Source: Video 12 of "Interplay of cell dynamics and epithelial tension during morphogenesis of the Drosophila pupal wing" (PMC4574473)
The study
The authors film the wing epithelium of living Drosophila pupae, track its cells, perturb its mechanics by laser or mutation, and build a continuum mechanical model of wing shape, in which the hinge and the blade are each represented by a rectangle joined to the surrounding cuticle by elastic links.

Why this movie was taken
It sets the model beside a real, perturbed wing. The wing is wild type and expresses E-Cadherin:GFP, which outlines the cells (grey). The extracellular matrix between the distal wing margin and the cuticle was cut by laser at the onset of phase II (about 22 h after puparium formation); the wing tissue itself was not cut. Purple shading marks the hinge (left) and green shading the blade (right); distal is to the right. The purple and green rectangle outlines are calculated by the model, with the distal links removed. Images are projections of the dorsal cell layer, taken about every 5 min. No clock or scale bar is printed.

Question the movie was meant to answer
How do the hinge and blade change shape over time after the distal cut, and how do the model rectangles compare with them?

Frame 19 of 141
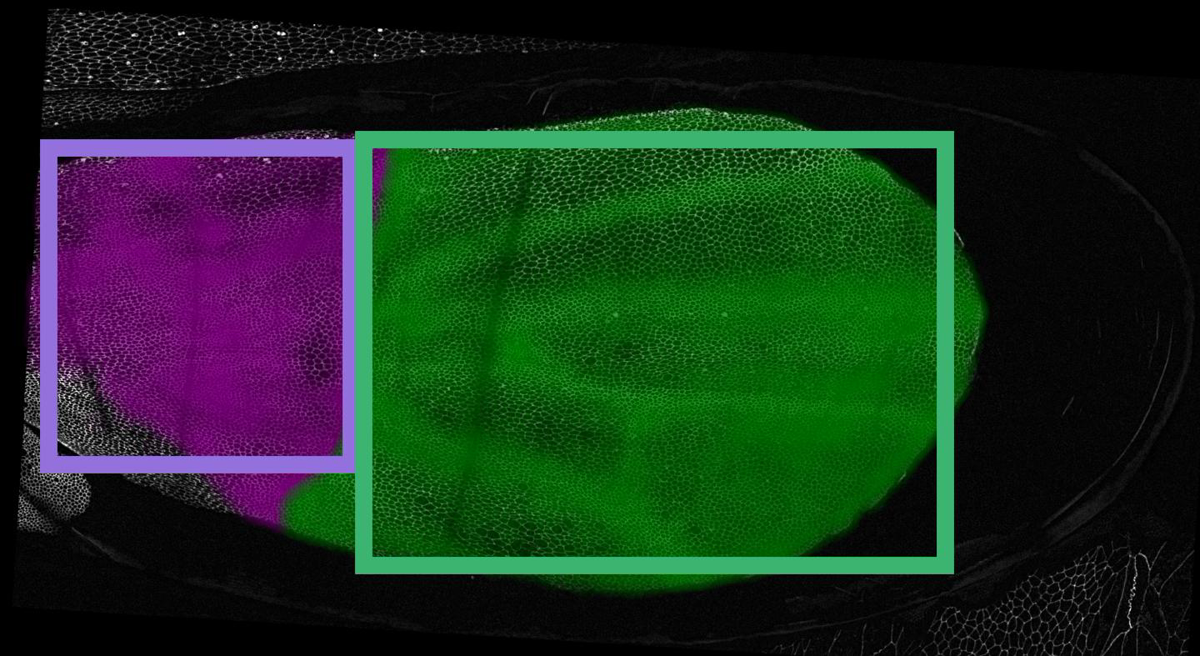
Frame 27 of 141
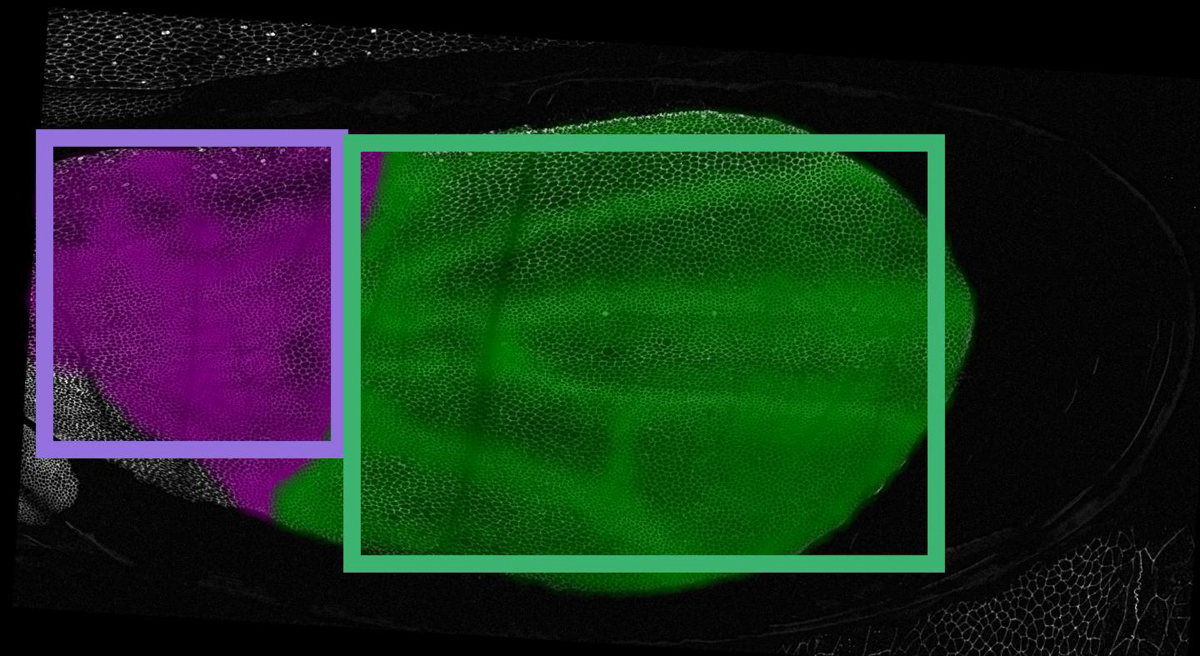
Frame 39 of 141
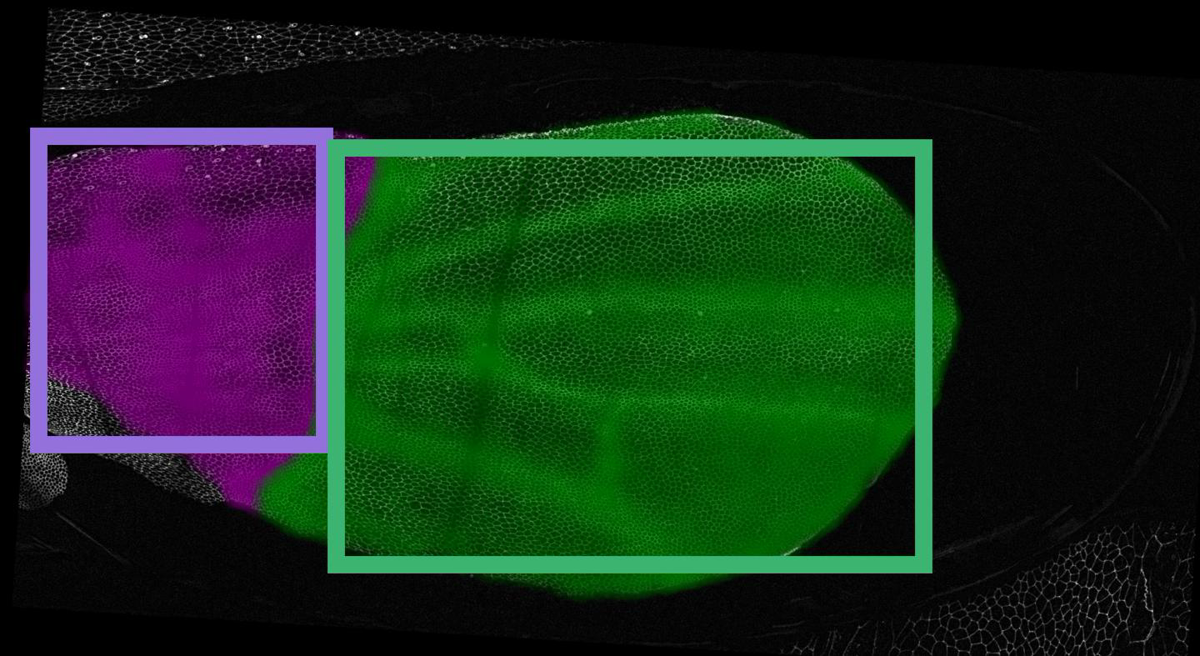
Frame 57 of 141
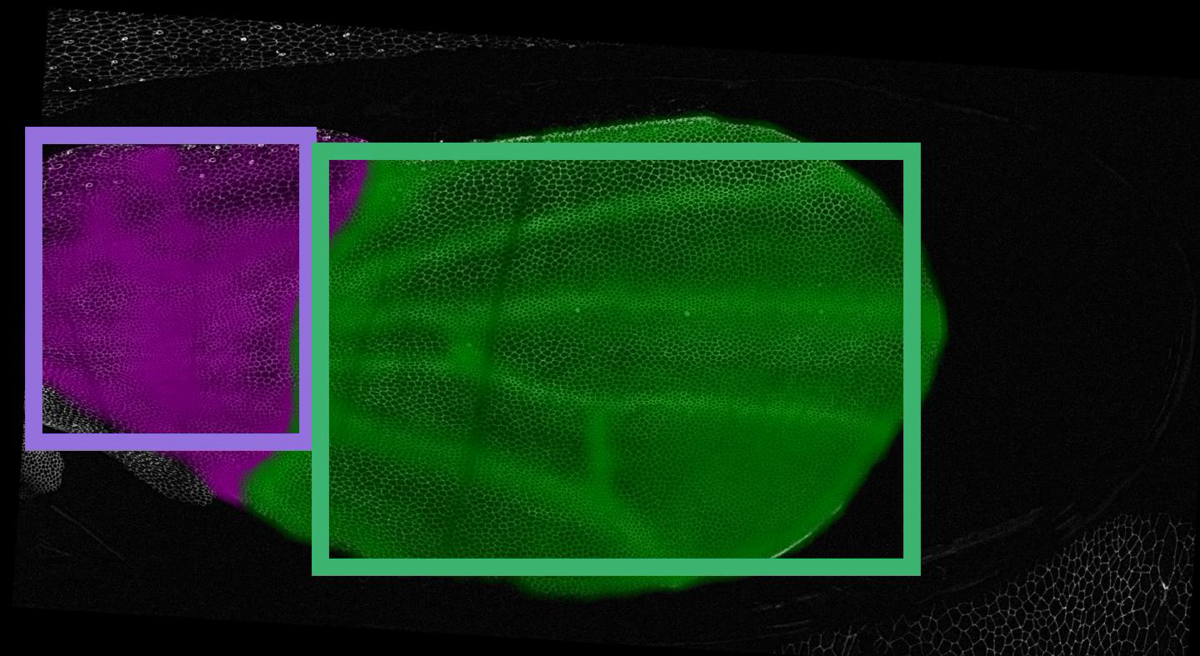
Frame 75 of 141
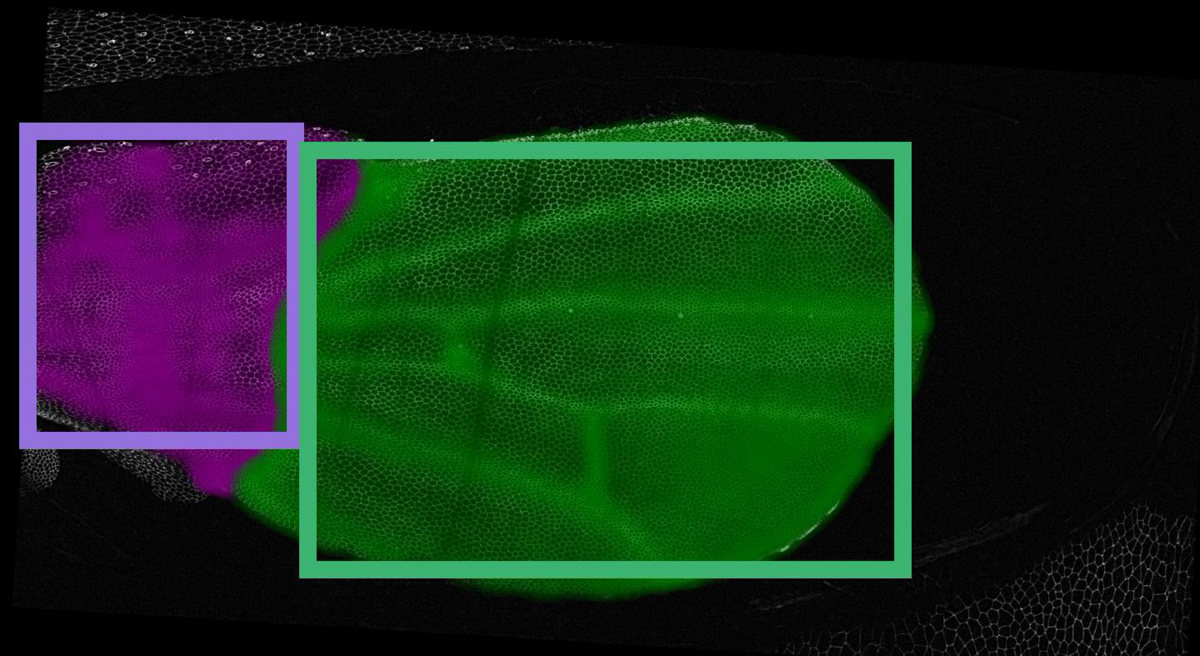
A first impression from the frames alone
The anterior margin forms a peak that hardly moves while the blade slides proximally past it. Seen: the anterior margin sharpens from a smooth arc into a tent-like corner. From roughly frame 33 to frame 141 the apex stays at almost the same place relative to the cuticle, while the crossveins, L3 points and tip travel proximally. The margin runs fairly straight on the proximal side of the corner and bends down on the distal side. Known: matrix links join the margin to the cuticle, and only the distal ones were cut. Inference: a localised anterior attachment may hold the margin outward here. If the same margin cells stay at the apex, the interior must shear past them. If cells pass through it, the apex is a geometric constraint rather than an anchor. The notes infer an anterior drag at the hinge-blade boundary but do not describe this peak, and a model with distributed links could not reproduce it.

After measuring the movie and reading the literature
Anterior corner stays; edge cells slip past it
In the one distally cut fly wing filmed, the anterior edge keeps a nearly fixed bend while cells just inside the edge slip slowly past it, so the bend is not a pinned group of cells; it may mark where cut and uncut attachments meet, but that cause is untested.

Untested first: no film includes a cut at the corner, so its cause cannot be shown, and the one other cut wing did not show the tight corner that a general "end of the cut" rule would predict.

In a single distally cut wing (Videos 9 and 12), the anterior margin becomes a bend that stays near one place while the blade is drawn toward the hinge. I measured in Video 9, which lacks the overlay. From frame 33 a two-line fit stays at 684 +/- 5 px; the topmost point drifts about 8 px proximally. The turn grows from 15 to 25-29 degrees because the distal limb steepens. Drift is small. Some sharpness is cosmetic: the bright margin line is missing distal to the bend in middle frames.

Do the same cells stay there? I straightened the margin and removed the edge line, which had biased ordinary tracking. From about 4 px inside the edge, tissue at the corner moved 11-16 px proximally after frame 40, and its streaks cross the corner. The corner is thus not a pinned group of these cells. The outermost row could not be followed, so a pin acting on it alone remains possible.

Edge tissue moves less than the interior: 27 px at 20 px depth against 54 px at 160. Along the edge the motion is nearly uniform after frame 40 (13-18 px at 12 of 12 positions, 10-18 px deep), with only a slight dip near the corner in the shallowest band. Before frame 40 tissue distal to the corner moved farther. The two sides therefore differ only early, although the bend keeps growing.

Two of two uncut wings lack the corner, one of them by eye. The dumpy-ov1 wing has a corner, but it travels. Lag of the anterior edge occurs in 3 of 3 wings tracked, so the cut does not create it.

The paper's Fig. 1F shows this outline with the cut drawn on it, ending 25-50 px distal to the corner and its former cells. Its text reports that anterior, posterior and distal matrix links restrain the wing, and its model is a rectangle without such a corner. I infer that the bend is the border between tethered and freed margin, at about 60%; a stiff edge, projection loss or a local anchor share the rest.

The peak is real but mostly expected from known attachments. What is left is modest: a bend that stays while near-edge cells slip past it, in one wing.

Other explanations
1. A localised anchor holding the same cells. For: bend stays within about 5 px; a slight dip of displacement in the shallowest bands; outermost row untracked. Against: from about 4 px inside the edge, cells pass the corner, and motion is near uniform over 220 px. About 10%; an anchor on the outermost row alone is not excluded.
2. Stiff bristle-row edge, with no special attachment. For: straight proximal limb, edge lags interior in 3 of 3 wings. Against as sole cause: the paper shows recoil after anterior cuts, so ties exist. About 15%.
3. Projection of the dorsal layer losing the margin distally. For: missing margin line, stepped outline, outer line reappearing at frame 160. Against: tissue on the two sides moves differently before frame 40. Adds to sharpness; about 13% as main cause.
4. Drift or a stitching seam. Cells cross the position smoothly and the crease hardly moves. About 2%.

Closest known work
PMC4574473 (source; opened by passages and figures): the nearest. Same wing; shows the final bent outline and that margin links to the cuticle shape the wing. Left as new: the bend staying in place over time, and near-edge cells slipping past it.
PMC7617321 (opened by passages): Dumpy tethers the wing and its loss lowers tension; nothing on a corner or edge slip in the passages returned.
PMC8520396, PMC2930355, PMC6035286 (abstract openings only, not opened): dumpy/docked wing shape genetics; apical matrix remodelling. None was tested as a match.

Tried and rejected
Rejected: phase-correlation drift on faint regions; 7-12 px edge patches, edge-biased; anterior-cut fits beyond x about 900; posterior outline of Video 9 and late dumpy-ov1 outlines, which jumped by tens of px; the frame 1 outline, contaminated by cuticle glare; the Video 12 corner fit. Dumpy-ov1 edge tracks near the rim had return errors of 3-18 px and support only a coarse lag. The first version of this report claimed a lasting step in edge motion at the corner; a check shows the step is confined to frames before about 40 near the corner. It also cited the dumpy-ov1 corner as support; that corner moves, so the support is withdrawn.

